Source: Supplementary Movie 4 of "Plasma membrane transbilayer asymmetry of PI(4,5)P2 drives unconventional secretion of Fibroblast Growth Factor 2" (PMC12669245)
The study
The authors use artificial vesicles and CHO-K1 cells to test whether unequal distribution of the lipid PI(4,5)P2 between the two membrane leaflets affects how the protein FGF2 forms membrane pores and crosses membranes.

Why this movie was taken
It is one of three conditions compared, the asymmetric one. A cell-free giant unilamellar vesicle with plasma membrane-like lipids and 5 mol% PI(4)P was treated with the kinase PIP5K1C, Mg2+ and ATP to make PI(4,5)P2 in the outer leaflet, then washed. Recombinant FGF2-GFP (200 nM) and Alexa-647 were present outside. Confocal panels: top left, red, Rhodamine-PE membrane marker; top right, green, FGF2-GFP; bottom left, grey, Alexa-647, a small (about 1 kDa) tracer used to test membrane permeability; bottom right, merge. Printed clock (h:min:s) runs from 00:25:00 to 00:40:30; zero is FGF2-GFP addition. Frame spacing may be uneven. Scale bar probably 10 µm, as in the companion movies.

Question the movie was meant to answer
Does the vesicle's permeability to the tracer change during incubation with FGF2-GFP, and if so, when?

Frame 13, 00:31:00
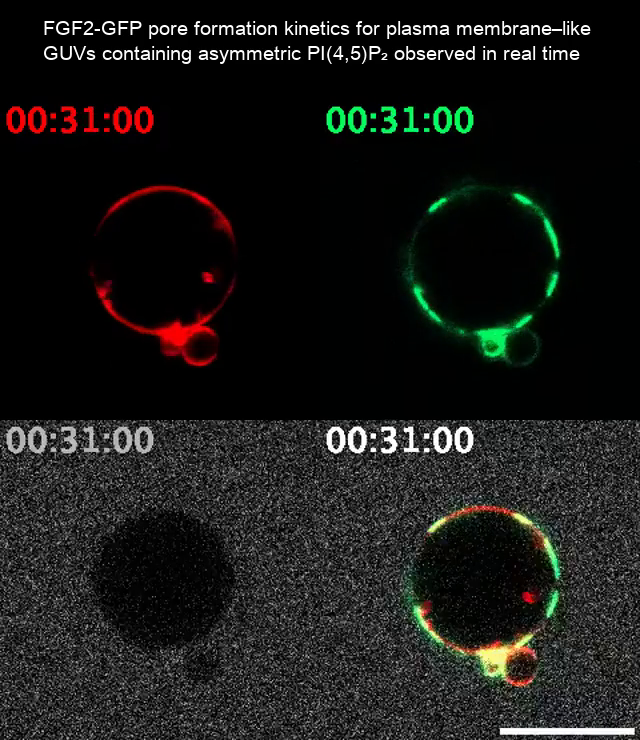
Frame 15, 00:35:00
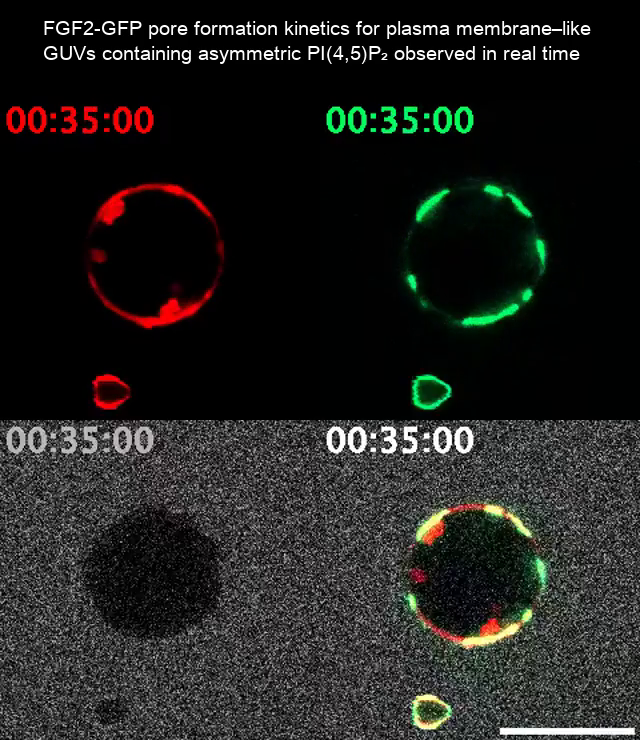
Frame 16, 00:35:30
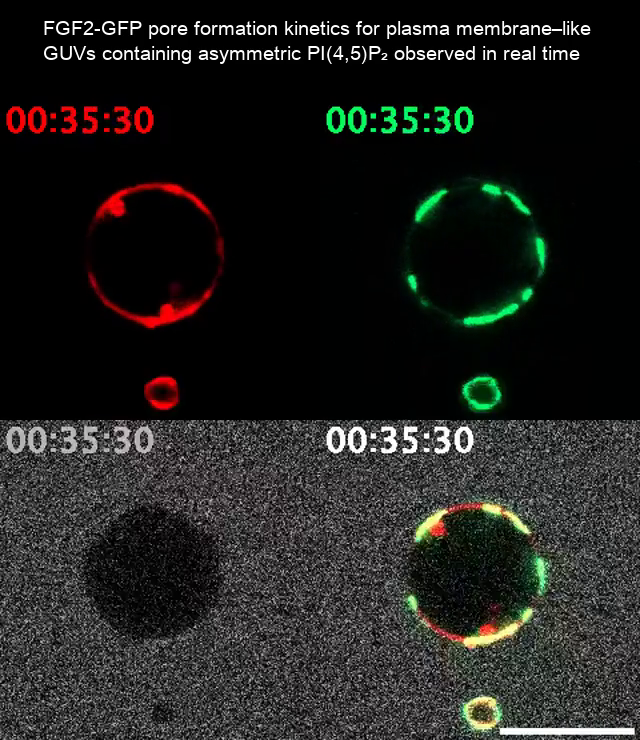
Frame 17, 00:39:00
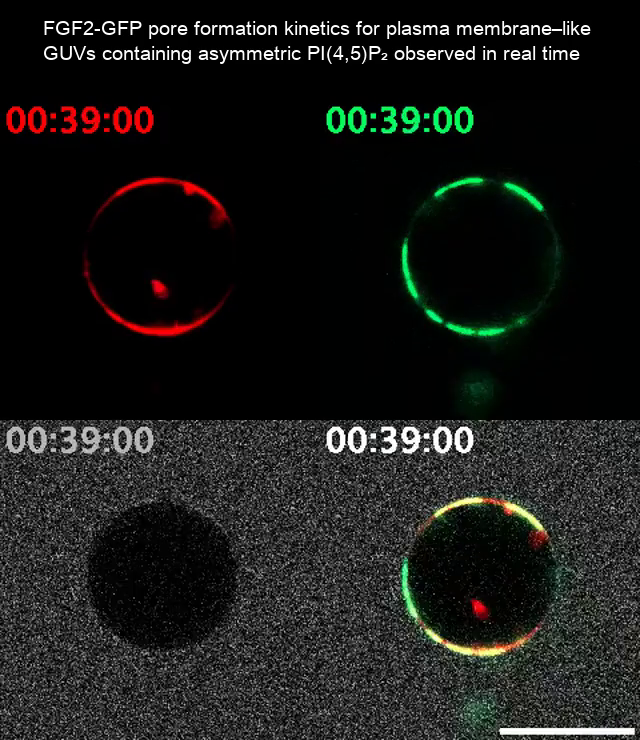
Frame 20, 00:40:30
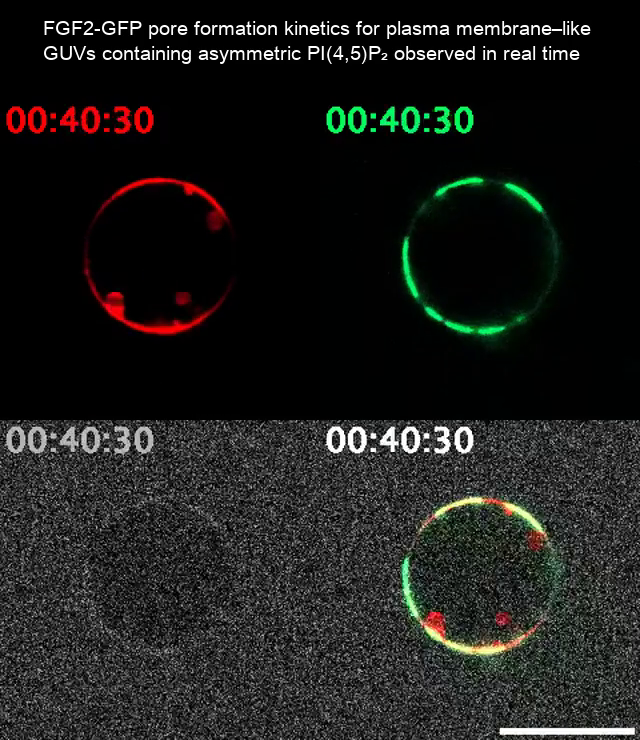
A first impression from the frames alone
All-or-none permeabilization after more than 40 minutes of FGF2 binding. Seen: the lumen stays dark in comparable sections from 25:00 to 40:00 (14% of bath at 40:00), then reaches about 79% within 30 s, while vesicle size, bath and FGF2-GFP pattern hold steady. Established: oligomeric FGF2 is proposed to open lipid-lined pores. Inference: by rough estimate this speed needs dozens of 2 nm pores opening nearly together, or one hole near 0.1 µm wide. It does not fit slow, independent addition of small stable pores. The candidates are cooperative opening, one pore that widens, or rupture that reseals. The long lag means binding and visible clustering do not set the moment of opening.

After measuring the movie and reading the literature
Sudden vesicle leak after long FGF2 incubation
A lipid vesicle coated with the protein FGF2 kept out a small dye for about 40 minutes and then filled most of the way within 30 seconds; this is the event the source paper was timing, and one of the three FGF2-treated vesicles filled slowly, so sudden filling is not a general rule.

What could not be tested comes first. The movie ends at the first filled frame, so nobody can see from it whether filling completes or the membrane reseals. No movie follows an FGF2-free vesicle for 40 minutes. 'All-or-none' is therefore not shown, and the cause of the opening in this vesicle is not tested.

What is seen is solid. The lumen holds at 12-15% of the bath dye in every near-equatorial frame up to 40:00 and is at 79% at 40:30, while bath brightness, radius and FGF2 pattern stay the same. One measurement goes slightly against a flat lag: after correcting for section size, the 40:00 frame is about 3 SD high, so a faint leak may have started just before it.

This is the event the study was built to time. Figure 4B prints this frame as the moment of pore formation and Figure 4C plots eight times per condition. The authors' reply to reviewers plots two symmetric vesicles that stay dark for about 70 minutes and then reach the bath level within one to two minutes. That larger FGF2 aggregates sit on intact vesicles is also known.

The reader's physical estimate is roughly sound. The mean rate, at least 0.047 per second, corresponds to one hole near 110 nm, or about 220 pores of 2 nm diameter. This rests on assumed dye diffusion and membrane thickness. It makes one or a few small pores unlikely in this vesicle, but cannot separate many pores, one enlarged pore or a brief tear.

The counts narrow the claim. Three of three FGF2 vesicles fill late; two of three fill fast. The kinase-treated symmetric vesicle is within about 2-fold of the main one. The untreated symmetric vesicle takes 15-20 minutes: 8% at 1:40, 22% at 1:45, 54% at 1:50, 79% at 2:00, a leak equal to one pore near 10 nm. An abrupt onset fits it better than a growing leak, but four points do not decide. Two of two FGF2-free movies stay sealed, for 15 minutes only.

Best account: a late, FGF2-dependent opening whose leak rate differs widely between vesicles. A tear remains possible, and so does spontaneous leakage, since 12-14% of protein-free vesicles leak in related work. Light damage is unlikely but not excluded: both fast vesicles were being imaged every 30 seconds. The only unreported remainder I found is a 22-29-fold spread in filling rate across three vesicles, one per condition. Interest is low.

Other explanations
1. Brief tear under tension that reseals, in an FGF2-weakened membrane. About 30%, overlapping the best explanation. For: one hole near 0.1 µm is enough; radius and patches unchanged. Against: no tear seen; only one leaky-to-intact GUV was found in PMC10267887. Untestable here.

2. Spontaneous or wash-damage leak in this one vesicle. About 15%. For: protein-free GUVs leak at 12-14% in PMC10267887; the background subtracted in this paper is not given in the parts read. Against: late onset; PI(4)P controls at zero after subtraction. No FGF2-free movie lasts 40 min.

3. Light damage. About 5-10%. For: both fast events were imaged every 30 s, while the slow one was imaged every 5-10 min at the time. Against: Movie 3 was dark through 141 frames; fixed-time counts in Fig. 5 show the same leakage.

4. Focus, bath or display artefact. Under 1%.

5. Asymmetry makes filling itself faster. Cannot tell from one vesicle per condition; symmetric Movie 5 is within about 2-fold.

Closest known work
Nearest: PMC12669245 (source, opened), same vesicle and event, plus peer-review traces with the same step in two other GUVs. Left as new: only the comparison of filling rates, three vesicles.

PMC10267887 (opened in passages): FGF2 on GUVs scored leaky or intact; intact ones carry the larger aggregates, so visible clustering is already known not to predict leakage; leaky ones almost always stay leaky. No sub-minute filling curve in the passages read.

PMC5601999 (opened in passages): same dye assay at 180 min; example ratios 0.96-0.97 filled, 0.05 unfilled. Endpoint only in the passages read.

PMC10945597 (opened in passages): cysteine mutants in the same endpoint assay.

PMC12415194 (opened in passages): piscidin 1; graded and all-or-none leakage as one continuum, with membrane asymmetry lowering pore energy. Same idea, different agent.

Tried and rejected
Rejected: focus, bath or gain change, saturation, swapped vesicle; leak in frames 15-16 (smaller section); slow leak over frames 1-14 (follows section size); abruptness specific to asymmetry (Movie 5 and two peer-review GUVs are symmetric).
Not settled: small excess in frame 19; growing leak in Movie 3; FGF2-GFP entry with the dye (lumen 1.20 to 1.19, but bath green is equally dim at 1.1, so equilibration would be invisible).
Searches for single-GUV peptide kinetics gave only PMC12415194 as a close match; classic studies were not retrieved, so are not cited.

